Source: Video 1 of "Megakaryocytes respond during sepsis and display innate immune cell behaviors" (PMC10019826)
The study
The authors count megakaryocytes in tissue and blood from patients with sepsis, and test in vitro how stem cell-derived megakaryocytes and the human megakaryoblastic leukemia line Meg-01 behave when given bacteria or microbial products.

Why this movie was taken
It is part of the microfluidic assay of Meg-01 behavior. A main channel (bottom) holds the cells; a comb of four narrow side channels joins one connecting channel leading to a circular well (top; 200 µm diameter by design). The well was primed with LPS and zymosan particles and the main channel washed with medium, so that a gradient forms from well to main channel. Transmitted light (grey) is overlaid with zymosan (red) and Hoechst nuclear stain (blue). Single panel, no printed clock or scale bar. The legend says 8 h; the methods say one image every 10 min for 18 h, which fits 109 frames better, so the timing is uncertain.

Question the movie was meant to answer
What do the Meg-01 cells do over time, and where are they relative to the channels and the primed well?

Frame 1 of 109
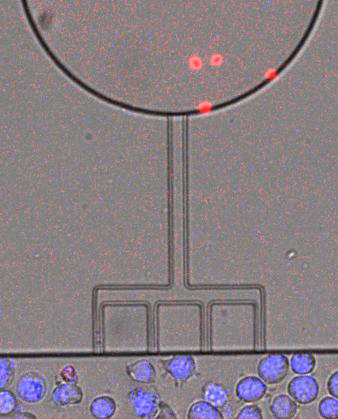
Meg-01 cells, a leukemic stand-in for megakaryocytes, are waiting at the foot of a maze that leads to microbial bait. Megakaryocytes normally mature in marrow beside sinusoids and push long cytoplasmic extensions through the vessel wall to shed platelets. They also carry innate receptors, including Toll-like receptors that can sense LPS and the yeast-wall particle zymosan. The assay asks whether such cells respond to these products by extending, migrating or taking up particles. Soluble LPS should diffuse down the channels, although the gradient itself is not visible, while the zymosan should act more locally.

At the start, all the cells lie in the main channel and none occupies the comb, the connecting channel or the well, where four zymosan particles sit. Judged against the 200 µm well, the cells are roughly 15–20 µm across and the side channels only several micrometres wide, so entry would require strong deformation of the cell and its large, Hoechst-filled nucleus. Most cells are round and probably weakly adherent, but a few near the comb are already angular or carry short, pointed protrusions. One of these touches the wall between two entrances. This shape could be spontaneous, so it is not yet evidence of sensing. A small body beside one cell carries both zymosan-channel and Hoechst signal, possibly a particle or a dying cell.

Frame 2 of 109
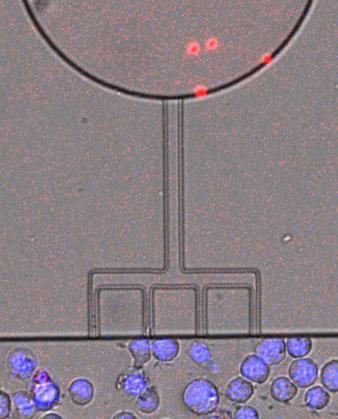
At least one Meg-01 cell appears to be probing a side channel. The pointed cell near the second entrance has moved up against the wall. Its nucleus sits beside the opening and a narrow cytoplasmic tail trails away from the comb, while a small bright tip without Hoechst signal now lies just inside the channel. This is probably an actin-driven protrusion advancing ahead of the stiff nucleus, though the tip could belong to the neighbouring cell or be debris.

That neighbour, spiky before, has rounded up and slid several micrometres toward the same entrance, so its earlier protrusions were transient. A third cell, with a small Hoechst-positive body beside it, has reached the wall below the third entrance. Judged against the channels, since the field itself shifted, other cells moved sideways or away, including the one still bound to the zymosan- and Hoechst-positive body, while the right-hand cluster barely moved. This mixture argues against uniform flow, but one interval cannot establish chemotaxis.

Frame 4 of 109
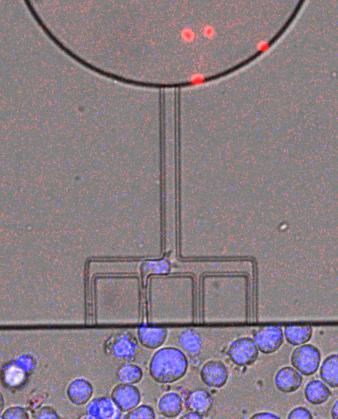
One Meg-01 cell has squeezed its whole nucleus through a side channel and now occupies the connecting channel, supporting the earlier reading of the tip as its leading protrusion. The pointed cell first poured through as a thin strand with a Hoechst-filled bulb at the far end. Its body then re-expanded and turned toward the arm leading to the well, with small projections at the junction and a tail behind. Nuclear passage of roughly 30 µm within one interval suggests a deformable nucleus, probably driven by actin protrusion and rear myosin contraction, although pressure-driven flow could help.

The round neighbour has settled across the same entrance. The pale strand beneath the migrant could be its own retraction tail or the neighbour's new protrusion. A large, round cell has also shifted toward this entrance, so some movement may be passive. The turn toward the well fits gradient sensing, but one cell cannot establish it; no cell has yet reached the zymosan.

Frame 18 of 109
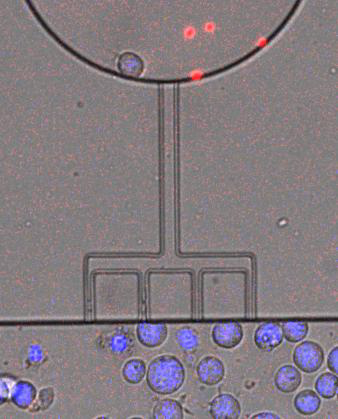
The migrating Meg-01 cell has completed the route and entered the primed well, but it did not home to the zymosan. It travelled up the connecting channel as a plug filling the lumen, keeping a small projection at its leading end and never reversing. It covered about 60 µm in the first two intervals, then slowed. Directional persistence and frontal protrusion favour active, probably actomyosin-driven migration, although confinement itself promotes straight travel and flow may have helped.

Once released, the cell rounded within a few frames, showing that its elongation was imposed by the walls. It then crept along the rim away from the nearest particle, just beside the exit. Any attraction was therefore more likely to soluble LPS, whose gradient should flatten inside the well.

The strand left behind disappeared, favouring a retraction tail. The neighbour still covers that entrance without entering, so responsiveness seems uneven. Beside it, a ragged cell's nucleus has become more compact and Hoechst-bright, possibly marking death.

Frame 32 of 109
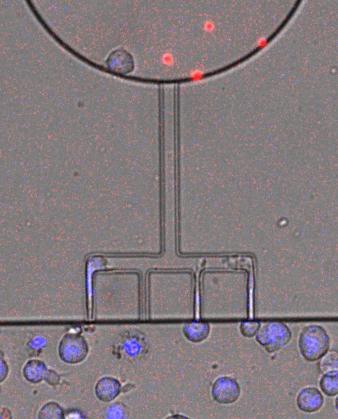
Entry into the comb is now a repeated behavior: three more Meg-01 cells are squeezing into the first, third and fourth side channels. The first-channel cell seems to have needed two attempts. It arrived along the wall and drew a Hoechst-filled strand about 13 µm into the channel, then backed out over four frames until its nucleus lay outside. One frame later it had re-entered, and its nucleus now runs up the channel and widens in the connecting channel as the front turns toward the well arm. Nuclear entry is therefore slow and reversible, probably a contest in which protrusion and rear contraction work against nuclear resistance. In the other two, bulbs remain outside while Hoechst-positive strands reach about halfway up the third channel and most of the way up the fourth, so these are migrating cells rather than proplatelet-like extensions alone.

The third-channel cell seems to be the neighbour that had stalled at the second entrance, so the earlier unevenness was partly delay. Flow may help deliver cells, since even the ragged, probably dying one shifted the same way, but staggered entry argues against a simple pressure pulse.

The cell in the well still puts out short-lived projections at the rim. One zymosan particle moved about 20 µm with no cell attached, so probably passively; none has been taken up.

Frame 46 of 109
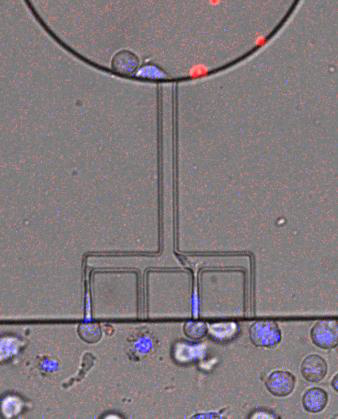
A second Meg-01 cell has reached the well, while three others that had pushed nuclear material into the comb backed out, so nuclear entry is not a commitment to cross. The first-channel cell dropped its tail at the junction, then climbed the arm as a smooth plug with a small frontal projection, at 11 to 16 µm per frame, slowing to about 5 µm per frame as it squeezed out. It now spreads against the rim beside the first arrival, again away from the nearest zymosan; no uptake is visible.

During that climb, Hoechst-filled strands withdrew from the third channel, then from the first, where a follower had already fanned its front into the connecting channel, and last from the fourth; all three cells rounded outside. Simultaneous advance and retreat argues against shared flow and suggests a contest between frontal protrusion and cortical tension, probably lost when the nucleus stalls. A front beyond the constriction is evidently not enough to win it. New attempts follow: nuclei now fill much of the first and third channels, and the third-channel front reaches the arm's base. Whether these are the cells that retreated is unclear, because others crowded the third entrance.

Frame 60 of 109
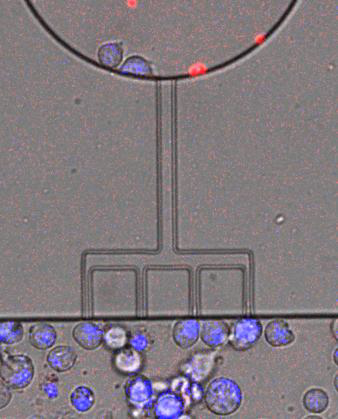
The Meg-01 cells keep probing the comb, but none gets its nucleus through, so no new cell reaches the well arm. The first- and third-channel cells pulled their nuclei back out almost at once, then sent cytoplasmic strands as far as the connecting channel with the nuclei largely outside, and withdrew again. Later a cell at the fourth entrance also put its front into the connecting channel, while the third-channel cell made shorter protrusions; all had mostly shrunk back. Actin protrusion probably enters readily, even over the full length, while the large nucleus resists and cortical tension recoils. The first and third cells cycled nearly in step, which weakens the earlier case against pressure changes, although the later fourth- and third-channel attempts came without the first.

More cells now line the wall and clump below the comb, consistent with attraction but also with drift. In the well, the two arrivals overlapped, then separated, the first extending a brief spike. A zymosan particle drifted to within about 3 µm of the first arrival and away again without being captured, so proximity alone has not triggered uptake.

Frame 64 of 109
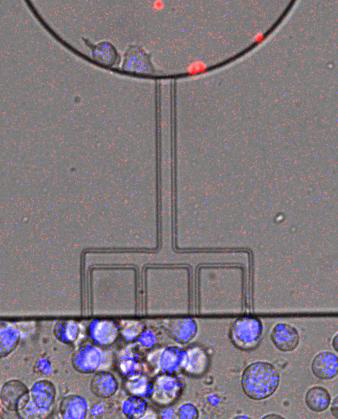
The third-channel cell makes the furthest push of this stretch and fails again. It sends cytoplasm up most of the side channel and draws a Hoechst-filled tip into the mouth, but one frame later the strand is gone and the cell sits rounded outside. Most of the nucleus never entered, so nuclear resistance and cortical recoil remain the likely limits. Neighbouring channels show no matching surge: the first stays empty and the fourth-entrance cell keeps only a short foot, which favours cell-driven probing over a shared pressure pulse.

Below the comb the clump thickens with bright, rounded cells and ragged bodies. A tailed cell between the third and fourth entrances leaves the wall, so contact there is reversible.

In the well, both arrivals become more active. The one farther from the exit first put out a short hook toward the drifting zymosan, stopping roughly 10 µm short, then lost it; it now extends a longer pointed arm along the rim, away from the particle. Its neighbour changes from a flat dome to a ruffled, spiky shape. Protrusions in both directions within two frames look like undirected exploration, and the zymosan leaves uncaptured.

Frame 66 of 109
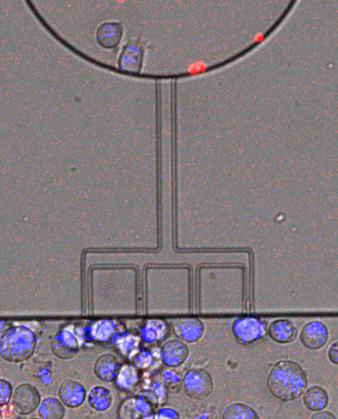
The two Meg-01 cells in the well are turning from the rim toward the open interior, while the comb stays closed to new arrivals. The farther cell gave up its arm within one frame, rounded, and had moved about 12 µm inward by the next, losing contact with the rim. The rim therefore no longer holds it; either active de-adhesion or local drift could explain the release. Its neighbour keeps a base on the rim but has narrowed and raised thin spikes from its inward end, a polarity consistent with actin-based protrusion. The drifting zymosan approached and receded again, so the inward turn could be a response to it, but neither cell touched it.

The third-channel cell sent in another thin strand, which vanished by the next frame with the nucleus still outside. This again fits easy cytoplasmic entry and failure at the nucleus. The fourth-entrance cell keeps its short foot. Below, the clump rearranges without clearing, and a compact Hoechst-bright body now seems to overlap a round cell near the second entrance; overlap alone does not show engulfment.

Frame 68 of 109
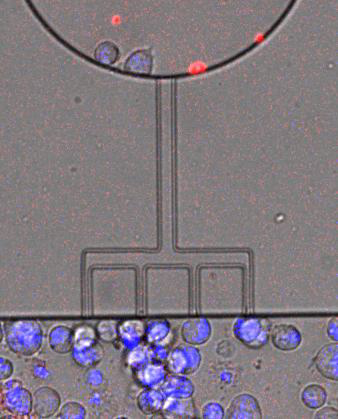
The third-channel Meg-01 cell can reach the connecting channel with cytoplasm alone, but it still cannot bring its nucleus along. Within one frame it sent a thin strand up the whole side channel, its tip turning at the junction toward the arm that leads to the well. By the next frame the strand was gone and the cell sat round at the entrance, nucleus outside. The first and second channels showed no matching surge, so this again favours cell-driven probing, with recoil probably coming from cortical tension when the nucleus fails to follow.

In the well, the inward turn noted last time was not sustained. The drifting zymosan came up against or almost against the farther cell, which carried small projections on opposite sides. The particle then lay about 20 µm away, uncaptured, and the cell had rounded and returned to the rim. Any contact was too brief or weak to cause engulfment. Its neighbour stretched inward to a point, then flattened into a dome with one short spike.

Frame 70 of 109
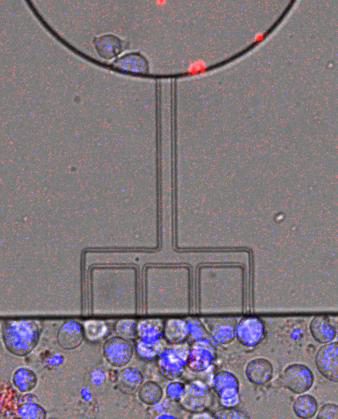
The third-channel Meg-01 cell, or one that has taken its place, makes another brief excursion. It sends a strand into the side channel that swells into a lens-shaped bulge midway, with no clear Hoechst signal. The strand is gone one frame later, so cytoplasm still enters without its nucleus. The fourth-entrance cell has also lost its foot and rounded up.

A small dark body without a cell attached travels about 35 µm up the second channel into the connecting channel. It had shuttled up and down that channel in the preceding frames, twice moving 7 to 10 µm back toward the main channel, and a body of one or two micrometres should diffuse some 20 µm in ten minutes. Diffusion therefore explains it without a steady flow toward the well.

In the well, the farther cell leaves the rim again, becoming angular with points on opposite sides, and meets its neighbour, which has spread toward it. The zymosan drifts off uncaptured. In the main channel, one clump cell shows speckled zymosan-channel signal, and a larger patch marks a ragged mass away from the comb; particles, adhering debris or autofluorescence could explain both.

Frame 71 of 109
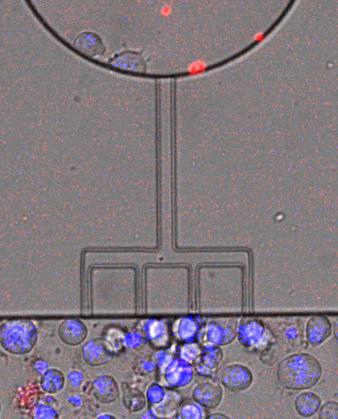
The Meg-01 cells make no headway into the comb in this interval. At the third entrance, a cell has at most a short foot just inside the mouth, its nucleus still outside. A bright cell has left the wall near the first entrance, and the clump has rearranged.

The small dark body moved on about 15 µm along the connecting channel to the base of the well arm. Two steps in this direction, after steps both ways, remain within what diffusion would give, so they do not take credit for the earlier climbs away from cell migration. Drift could still help pack cells below the comb, though it cannot by itself explain their repeated retractions.

Speckled zymosan-channel signal in the clump has shifted and is fainter, which is weak ground for stable uptake; the stronger patch stays on the ragged mass away from the comb.

In the well, the contact between the two arrivals was transient: the farther cell rounded and returned about 13 µm to the rim, while its neighbour flattened with several short spikes. The drifting zymosan came slightly nearer but remains far from both.

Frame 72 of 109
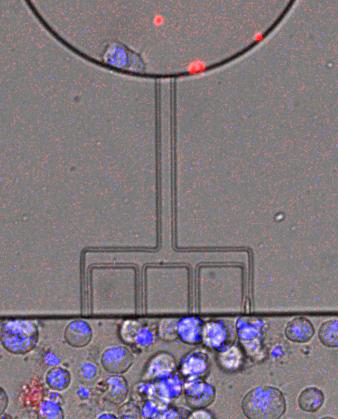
The fourth-entrance Meg-01 cell is probing again: it pushes a lens-shaped foot about 10 µm into the channel, without clear Hoechst signal, while its nucleus stays below the wall. The third-channel foot has gone and the other channels are empty, so this again looks like a local, probably actin-driven protrusion.

The small dark body moved only about 3 µm at the base of the well arm, where a steady current toward the well should have carried it on.

In the well, the farther cell leaves the rim and moves about 20 µm onto its neighbour. Their outlines merge and most of the spikes have gone; earlier separations make transient overlap likelier than fusion. The zymosan drifts nearer, uncaptured.

The clump loosens as some cells move away, and little zymosan-channel signal is left in it. The ragged mass away from the comb keeps its speckles, so stuck particles or dying-cell debris remain the likeliest source.

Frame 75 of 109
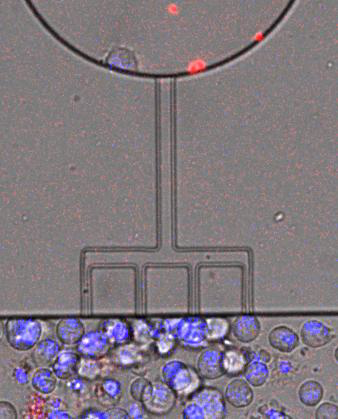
The Meg-01 cells keep crowding the comb without crossing it. The fourth-entrance cell's foot thinned but persisted for one frame, then disappeared, leaving a round cell with its nucleus below the wall; this is another probe that failed to engage the nucleus. The clump reassembled under the second and third entrances and now packs against the wall, yet no cell body has entered, so accumulation alone does not produce passage.

In the well, the overlapping cells separated at once, which rules out lasting fusion. The farther cell rounded with a spike and moved about 19, then 12 µm away from its neighbour. It is no longer distinguishable: it probably left the imaged part of the well, though overlap or lysis is possible. The remaining dome, probably the neighbour, keeps short projections, and the free zymosan drifted away and back uncaptured.

A small dark body, probably the earlier one, moved about 12 µm into the base of the well arm, then about 19 and 12 µm away from it, as expected of diffusion. Faint zymosan-channel speckles on ragged clump bodies do not establish uptake.

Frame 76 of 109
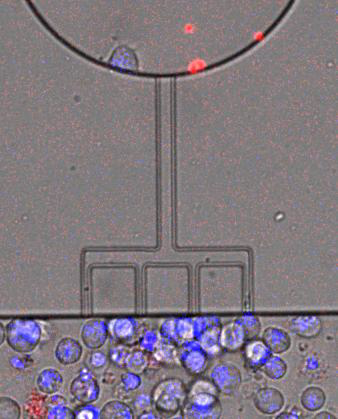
The fourth-entrance Meg-01 cell starts another attempt to enter the comb, one frame after losing its previous foot. A thin, granular strand now reaches roughly 13 µm into the side channel, nearly half its length. The strand carries only faint, patchy signal that might be Hoechst, while most of the nucleus is pressed against the wall outside. This is probably an actin-driven protrusion beginning to draw on the nucleus, though cytoplasm alone has come this far before and recoiled. The small dark bodies in the first and connecting channels barely move meanwhile, which argues against flow carrying the strand in.

The clump under the second and third entrances reshuffles but stays dense, and nothing else enters. A round cell, probably from farther along the wall, now sits by the first entrance.

In the well, the remaining cell has lost its projections and become a smoother, narrower dome, still on the rim. The free zymosan moved about 15 µm without coming nearer to it, and the missing cell has not reappeared.

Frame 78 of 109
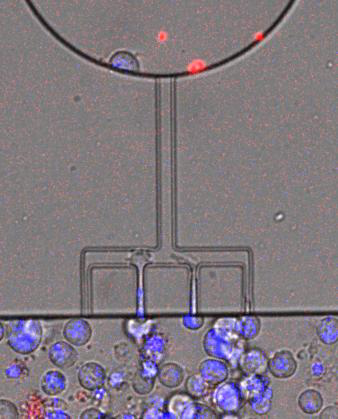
Two Meg-01 cells break the stalemate, and the one at the second entrance is now drawing its nucleus into the comb. Both the second- and third-channel cells first sent cytoplasm the full length of their channels and into the connecting channel, with their nuclei still outside. The second cell's front then spread into a ruffled fan on both sides of the channel mouth, while a Hoechst-filled strand entered about 20 µm behind it. Its pale body outside has lost most of its nuclear signal. Actin assembly at the widened front probably provides anchorage for pulling the nucleus, perhaps helped by rear contraction. Earlier nuclei backed out from similar depths, and one of them had a similar fan ahead of it, so passage is not assured.

The third cell's tip bends toward the well arm, but only the tip of its nucleus has been drawn into the mouth. Simultaneous entry could reflect a pressure change, yet the fourth cell keeps only a thin foot.

In the well, the cell rounded with short projections; zymosan drifted nearer, uncaptured.

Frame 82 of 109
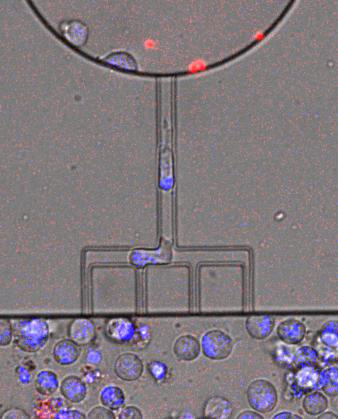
Two more Meg-01 cells have carried their nuclei through the comb, making four crossings. The second-channel cell's nucleus reached the connecting channel within one frame of my last note; the third-channel nucleus entered its channel then and emerged one frame later. Both fronts had spread beyond the constriction first, consistent with a distal anchor helping to pull the nucleus, probably with rear contraction.

The third-channel cell then overtook its neighbour, turned into the well arm and climbed about 20 µm in the latest interval, its thin front leading and nucleus trailing. The second cell, whose front had spread both ways, shortened its tail and only now extends around the corner. Their different progress favours active steering, though the leader may also have blocked its neighbour.

Below, the clump has dispersed and the fourth-channel foot has gone, so crowding at the comb was reversible.

In the well, a cell reappears along the rim, spiky and then rounder. It is probably the missing arrival, making lysis or fusion unlikely. Zymosan remains uncaptured.

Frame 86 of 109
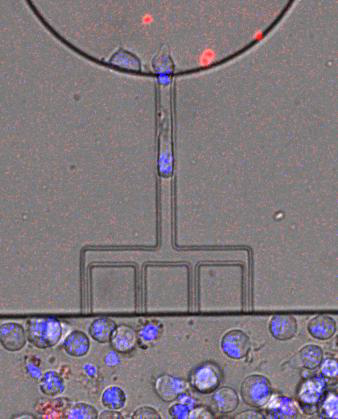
Both new crossers are climbing the well arm, and the leader is now emerging as the third Meg-01 cell to reach the primed well. The second-channel cell extended its front around the junction, drew its nucleus into the arm one frame later, then climbed about 25 µm per frame and dropped no visible tail. The leader covered only about 15 µm per frame over the same two intervals, so the gap narrowed. Two cells nearly filling one lumen should travel together if carried by flow, so their unequal speeds favour migration driven by each cell. Both keep the nucleus behind an extended front, and the leader's Hoechst signal is last at the exit while its cytoplasm already bulges inward to a point.

In the well, the farther cell left the rim, carrying short spikes, and moved out of the imaged area. The other rounded, then became angular. The zymosan pair near the exit shifted as the leader emerged, probably displaced, but was untouched. The comb is now empty.

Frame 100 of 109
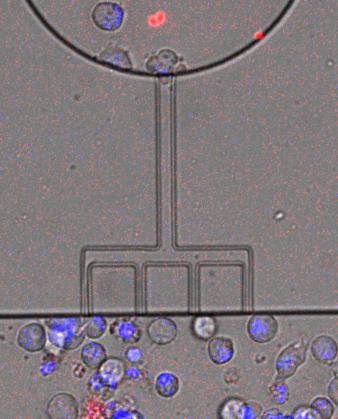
A fifth Meg-01 cell has carried its nucleus through the comb, climbed the arm and is now emerging into the well. It used the third channel: its front forked in the connecting channel, consistent with distal anchorage, while Hoechst filled the strand behind. It gathered into a compact block at the junction, rounded the corner and climbed as a plug, about 35 and then 60 µm per frame. At the exit its surface broke into rounded lobes, probably blebs as confinement ended, though early damage is possible. Meanwhile, a first-channel cell extended cytoplasm to the connecting channel without a clear nucleus, then shortened to a thin foot. Advance beside retreat again favours cell-driven migration.

The two preceding crossers cleared the arm early. The follower covered its last 60 µm in the one interval when the leader left the exit, so the leader may have been holding it back. A spiky cell, probably the leader, reached the zymosan pair with a tapered end, then left the imaged area. The rounded follower moved inward and came against the pair and later the free particle. Neither took any up. The follower and the pair then shifted the same way as the fifth climbed, suggesting local fluid displacement. Two arrivals are probably outside the imaged area.

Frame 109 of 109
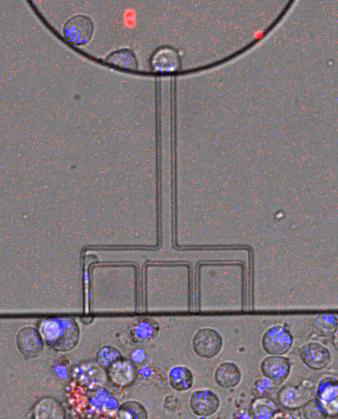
A sixth Meg-01 cell is drawing its nucleus through the comb, more slowly than the earlier cells. In the first channel, cytoplasm led toward the connecting channel. The Hoechst-filled nucleus then entered as a narrow strand and advanced about 20 µm over six frames, while the body outside shrank to a small bulb. Its front now rounds the corner, probably anchoring the pull while the rear contracts. The other side channels stay empty, which argues for a cell-driven advance, but the recording ends before it clears the channel.

The fifth arrival apparently survived its lobed exit, which weakens my suggestion of early damage. It rounded briefly, moved about 40 µm along the rim in one interval, turned lobed again and swung off the rim toward the edge of the imaged area. It then came back against or nearly against a fixed zymosan particle, followed the rim to the exit and rounded up, leaving the particle in place. The persistent lobes suggest bleb-driven movement, partly out of focus. Contact, if made, did not trigger uptake.

In the main channel, zymosan-channel signal persists on a ragged mass, so stuck particles or autofluorescent debris remain likelier than phagocytosis. Repeated crossings fit attraction, but without a gradient-free control they cannot prove chemotaxis.

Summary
Meg-01 cells cross a tight maze by sending cytoplasm ahead, probably by actin protrusion, then dragging the Hoechst-filled nucleus through side channels about 5 to 6 µm wide, probably with a distal anchor and rear contraction. Times assume 10 min per frame (18 h); a companion recording of the same device, also 109 frames, carries a clock running to 18:00, which supports this over 8 h. At the start all cells lay in the main channel. One nucleus passed the comb by 0.5 h (frame 4), and that cell had entered the well by about 1.8 h (frame 12). A second arrived by about 7 h (frame 44), after one failed nuclear entry (frames 22–26), while three others withdrew nuclear material. From about 8 to 12.5 h cells crowded the comb and probed repeatedly, but none crossed. Two nuclei then passed by about 13.2 h (frame 80); both cells had cleared the arm by about 14.5 h (frame 88), and a fifth emerged at 16.5 h (frame 100). At 18 h a sixth was still squeezing through. Arrivals rounded, spread and moved near the rim or into the interior, without visible zymosan uptake.

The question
The cells probe the side channels, often retract, and sometimes squeeze through and climb to the primed well. The movie shows this clearly (frames 4, 12, 44, 80, 86, 100). Five cells reached the well, and none was seen going back down the arm; a sixth was in the first channel at frame 109, when three cells were visible in the well. Most cells stayed in the main channel. The movie only partly shows why. Retractions alongside advances (frames 34–40), unequal climbing speeds (frames 84–86) and a small free body that wandered both ways (frames 64–76) favour active migration over steady shared flow. Meg-01 cells can respond to LPS, which activates NF-κB in them [PMC7036890], but the gradient is invisible and there is no unprimed control, so chemotaxis is not proven.

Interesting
First, the nucleus may act as a checkpoint, as nuclear deformation limits passage through constrictions in other cells [PMC12867410]. Cytoplasm often entered and recoiled with the nucleus outside (frames 50–76), and some nuclei went well into the channel and still backed out (frames 22–26 and 34–40). A front in the connecting channel preceded the well-resolved passages (frames 78–80, 93–96), but similar fronts also failed (frames 35, 50–52, 56), so distal anchorage may be needed without being enough. I am fairly confident of the pattern, less of the mechanism. Lamin A/C depletion, myosin inhibition and wider channels, with actin imaging, would test it.

Second, reaching the well did not lead to capture. Several cells came against or nearly against zymosan (frames 67, 88, 91, 94, 106) and each time the particle was left behind. Soluble LPS might guide entry while adhesion or confinement keeps cells there. The absence of visible uptake is moderately certain in the imaged area; the cause is a guess. LPS-only, zymosan-only and unprimed wells, plus pH-sensitive particles, would separate these.

Third, crossings were episodic, and a clump built up (frames 62–76) before two cells crossed nearly together; it had left the comb by frame 82. The follower in that pair sped up to about 60 µm per frame only when the leader left the exit (frames 86–87). Neighbours might cooperate or block one another, or the timing may be chance or pressure. Confidence is low; varying cell density and adding inert tracer beads would help.

